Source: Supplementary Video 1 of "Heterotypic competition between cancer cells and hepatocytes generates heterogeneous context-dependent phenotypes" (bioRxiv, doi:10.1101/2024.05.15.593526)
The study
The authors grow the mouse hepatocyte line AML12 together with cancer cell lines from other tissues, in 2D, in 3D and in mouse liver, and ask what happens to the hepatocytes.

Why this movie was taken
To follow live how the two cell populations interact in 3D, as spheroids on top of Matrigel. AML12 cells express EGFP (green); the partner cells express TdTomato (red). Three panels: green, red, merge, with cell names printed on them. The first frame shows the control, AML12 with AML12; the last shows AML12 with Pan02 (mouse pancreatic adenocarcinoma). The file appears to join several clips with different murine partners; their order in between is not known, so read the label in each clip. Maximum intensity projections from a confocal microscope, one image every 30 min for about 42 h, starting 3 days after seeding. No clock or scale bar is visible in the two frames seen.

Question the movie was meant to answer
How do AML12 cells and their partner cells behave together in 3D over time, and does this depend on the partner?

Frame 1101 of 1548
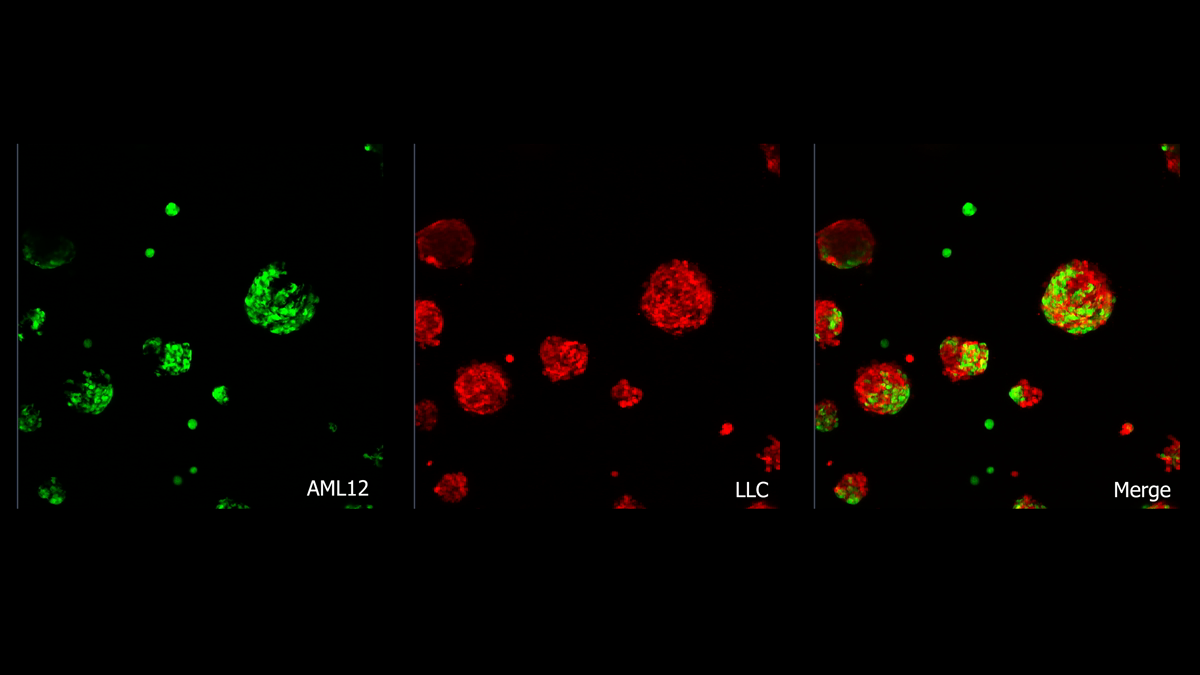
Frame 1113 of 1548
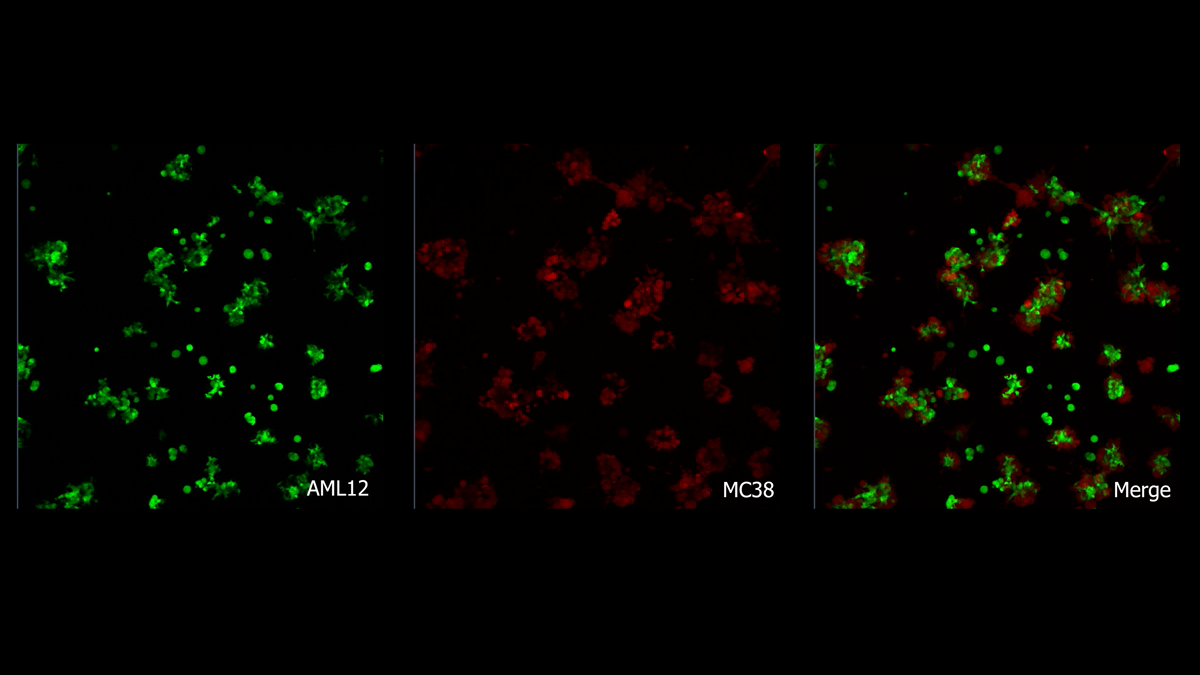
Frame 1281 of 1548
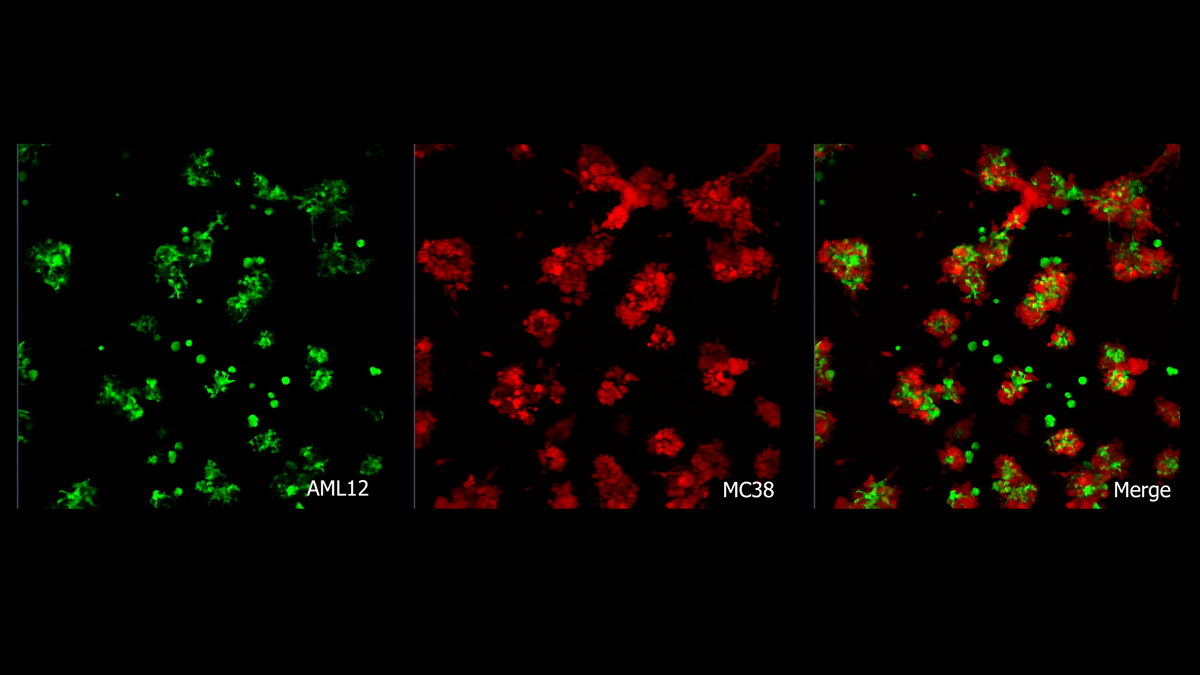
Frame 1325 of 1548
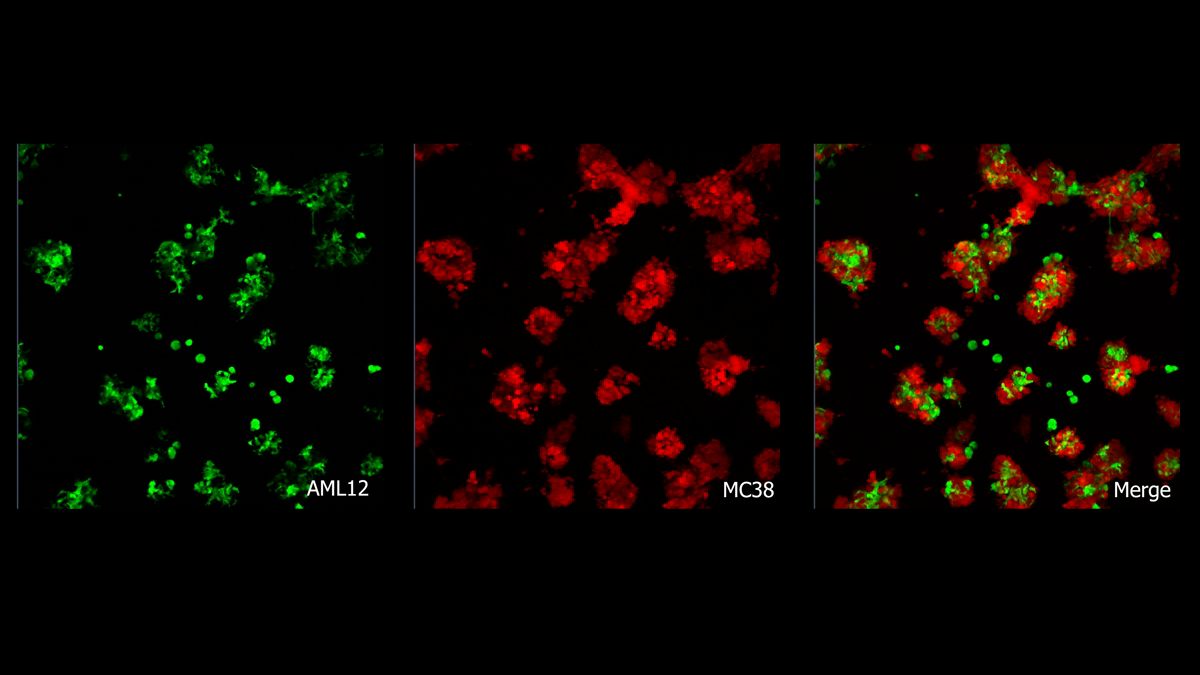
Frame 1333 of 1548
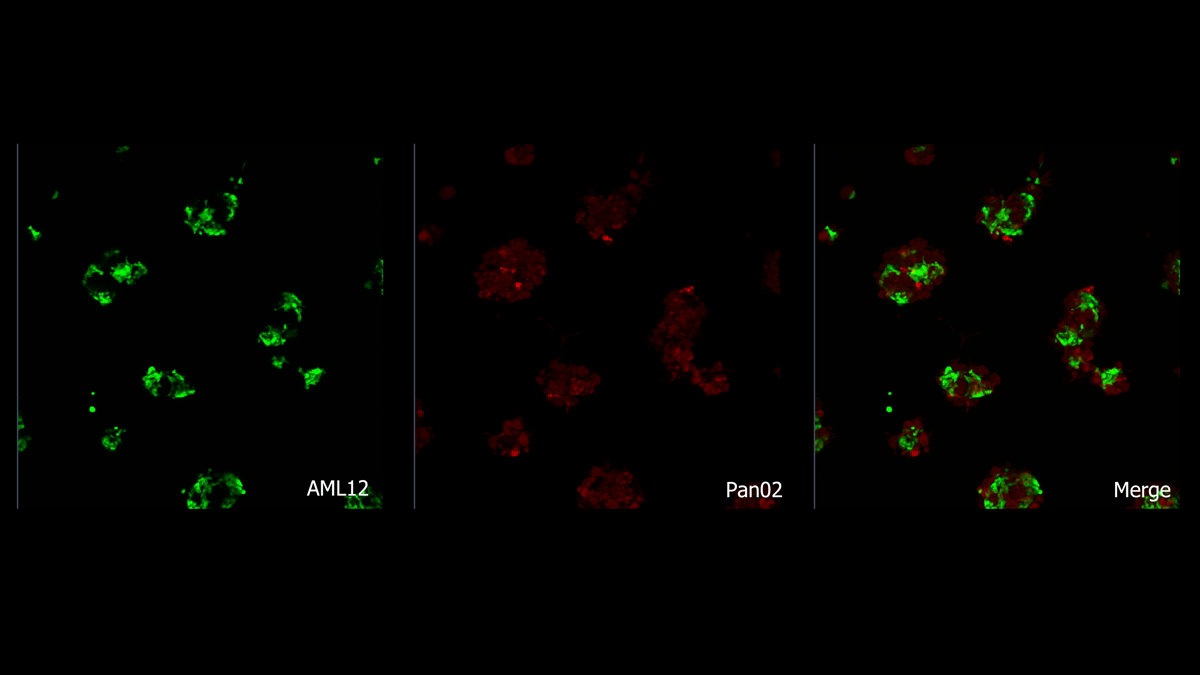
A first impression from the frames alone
AML12 bodies that dock late form a smooth cap and do not interleave with MC38. Several round AML12-only bodies lie just off the tip of an MC38-rich cluster, come together, dock and merge into a lobed cap by about 1280-1324. The cap stays smooth and separate, while AML12 cells already inside the same cluster form angular networks. The difference within one cluster suggests history dependence: cells mixed during aggregation become interleaved, but hepatocytes with established junctions, polarity or basement membrane resist MC38 entry. The mechanism is inference, and the time after docking is short.

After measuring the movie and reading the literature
Late-docking liver-cell balls have mixed fates
Round balls of liver cells that touch a tumour-cell cluster late mostly keep a smooth outline until filming ends, but the one singled out has begun to deform on one side and a few others open up, so the movie cannot show that such balls resist mixing because of their history.

What cannot be tested comes first. Whether ball history matters needs balls of different age with matched contact time, z-stacks, and junction or matrix stains. None is in this movie. My own alternative, elapsed contact time, is also weakened by a count: 4 of 7 MC38 balls with about 20 h or more of nominal contact had not opened.

AML12 hepatocytes and MC38 cancer cells are seeded together on Matrigel. By day 3 some hepatocytes lie inside mixed clusters and others remain as round balls. The reader saw two balls join one MC38 cluster and stay as a smooth cap.

The docking is real and the clip is continuous. MC38 protrusions reach first the right ball, then the left; the balls join each other at about 19 h. The cap is smooth for hours but not throughout. The left lobe loses disc-likeness, 0.97-0.99 to 0.85, and in the last three to four hours its inner half is dim, angular and overlapped by red. The right lobe barely changes, and the two lobes remain distinct.

Among 11 tracked MC38 balls that met red cells, 7 end unbranched, 1 joined an angular network within about 9 h of contact, 2 (one is the target left lobe) are beginning to open, and 1 fades with unknown fate. With 4T1, 1 of 5 AML12-only balls shows the whole sequence: contact at about 20 h, about ten hours as a compact oval, then branching. With CT26, 0 of 2 branched. No free ball lost shape in the AML12 control (0 of 44). So smooth docking is common and not absolute.

The comparison inside the target cluster confounds history with contact time, since interior hepatocytes were mixed before filming began. An early stage of fusion is my leading inference at 0.5; lasting resistance in some balls (0.25) and depth overlap in projection (0.2) stay open. Red overlap is weak evidence because red brightens through the clip, and the one MC38 conversion may include depth shading.

The paper already reports that cancer spheroids attract and incorporate AML12 spheroids, naming MC38. Its day 5 and 12 MC38 stills show mostly angular hepatocytes inside clusters and no obvious caps, in other fields. Figs S3, S4, S5, S7 and 5 do not settle it. Age-dependent fusion boundaries are known in MSC spheroids (PMC13579038).

Verdict: docking confirmed, smooth cap partly confirmed, history dependence not supported. What remains is a modest lead: equal-aged balls differ after docking.

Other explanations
1) Lasting resistance in some or most balls (size, cohesion, junctions, matrix). For: 7 of 11 MC38 balls unbranched, 4 of 7 after about 20 h or more. Against: 1 of 11 joined and 2 of 11 opening in the same clip, 1 of 5 branched with 4T1, all of the same culture age, so age alone is not enough. No markers. 0.25.
2) Projection: cap and cluster at different depths, or touching only in projection. For: maximum projections only; several 'contacts' are small overlaps. Against for the target: the bodies move with the tip and flatten where red touches. 0.2.
3) Dead or inert balls. Against: the left body grows from 81 to 93 px and brightens before contact, then deforms. 0.03.
4) Display or red-gain effect. Red brightens through the clip, so red overlap is weak evidence; shape change in green does not depend on it. 0.02.

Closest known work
Nearest: source preprint 10.1101/2024.05.15.593526 (opened): same movie, reports attraction and incorporation of AML12 spheroids; what is left is only the shape of the ball after contact.
PMC13579038 (opened at passages): MSC cartilage spheroids; day-1 pairs fuse fast, day-7 and day-14 pairs keep boundaries. Nearest controlled test of the reader's idea; no hepatocytes or tumour, and age was varied, here it was not.
PMC13141807 (opened at passages): spheroid maturation governs fusion of ligament and bone-cell spheroids; no tumour.
PMC8596109 (opened at passages): fusion of MSC and chondrocyte spheroids; no tumour.
PMC5882940 (abstract only): breast tumour spheroids fuse with osteocyte spheroids and shrink.
PMC5537356 (abstract only): heterotypic interfacial tension keeps embryonic tissues apart.
My searches found no paper on docked AML12 or hepatocyte caps.

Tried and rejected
My first statement that the rule 'fails' was too strong: the full count gives 1 of 11 MC38 balls joined and 2 of 11 opening, so it is narrowed. Automatic free/contact sorting counts nearby red as contact and mixes in pre-mixed bodies; its p-values are support only, and 4T1 is not significant. The 1-px red gap dates nominal contact earlier than the eye does for the target left body (21 h against 24-29 h), because of red near its neighbour. Solidity of the joined cap (0.80-0.85) mainly reflects two lobes. MC38 (77,255) and (92,209), and 4T1 (245,114), have low final NCC from fading, shrinking or running into another body, and were not counted as conversions. B16 contacts were not checked by eye. Eye classification was by one reader, not blinded.

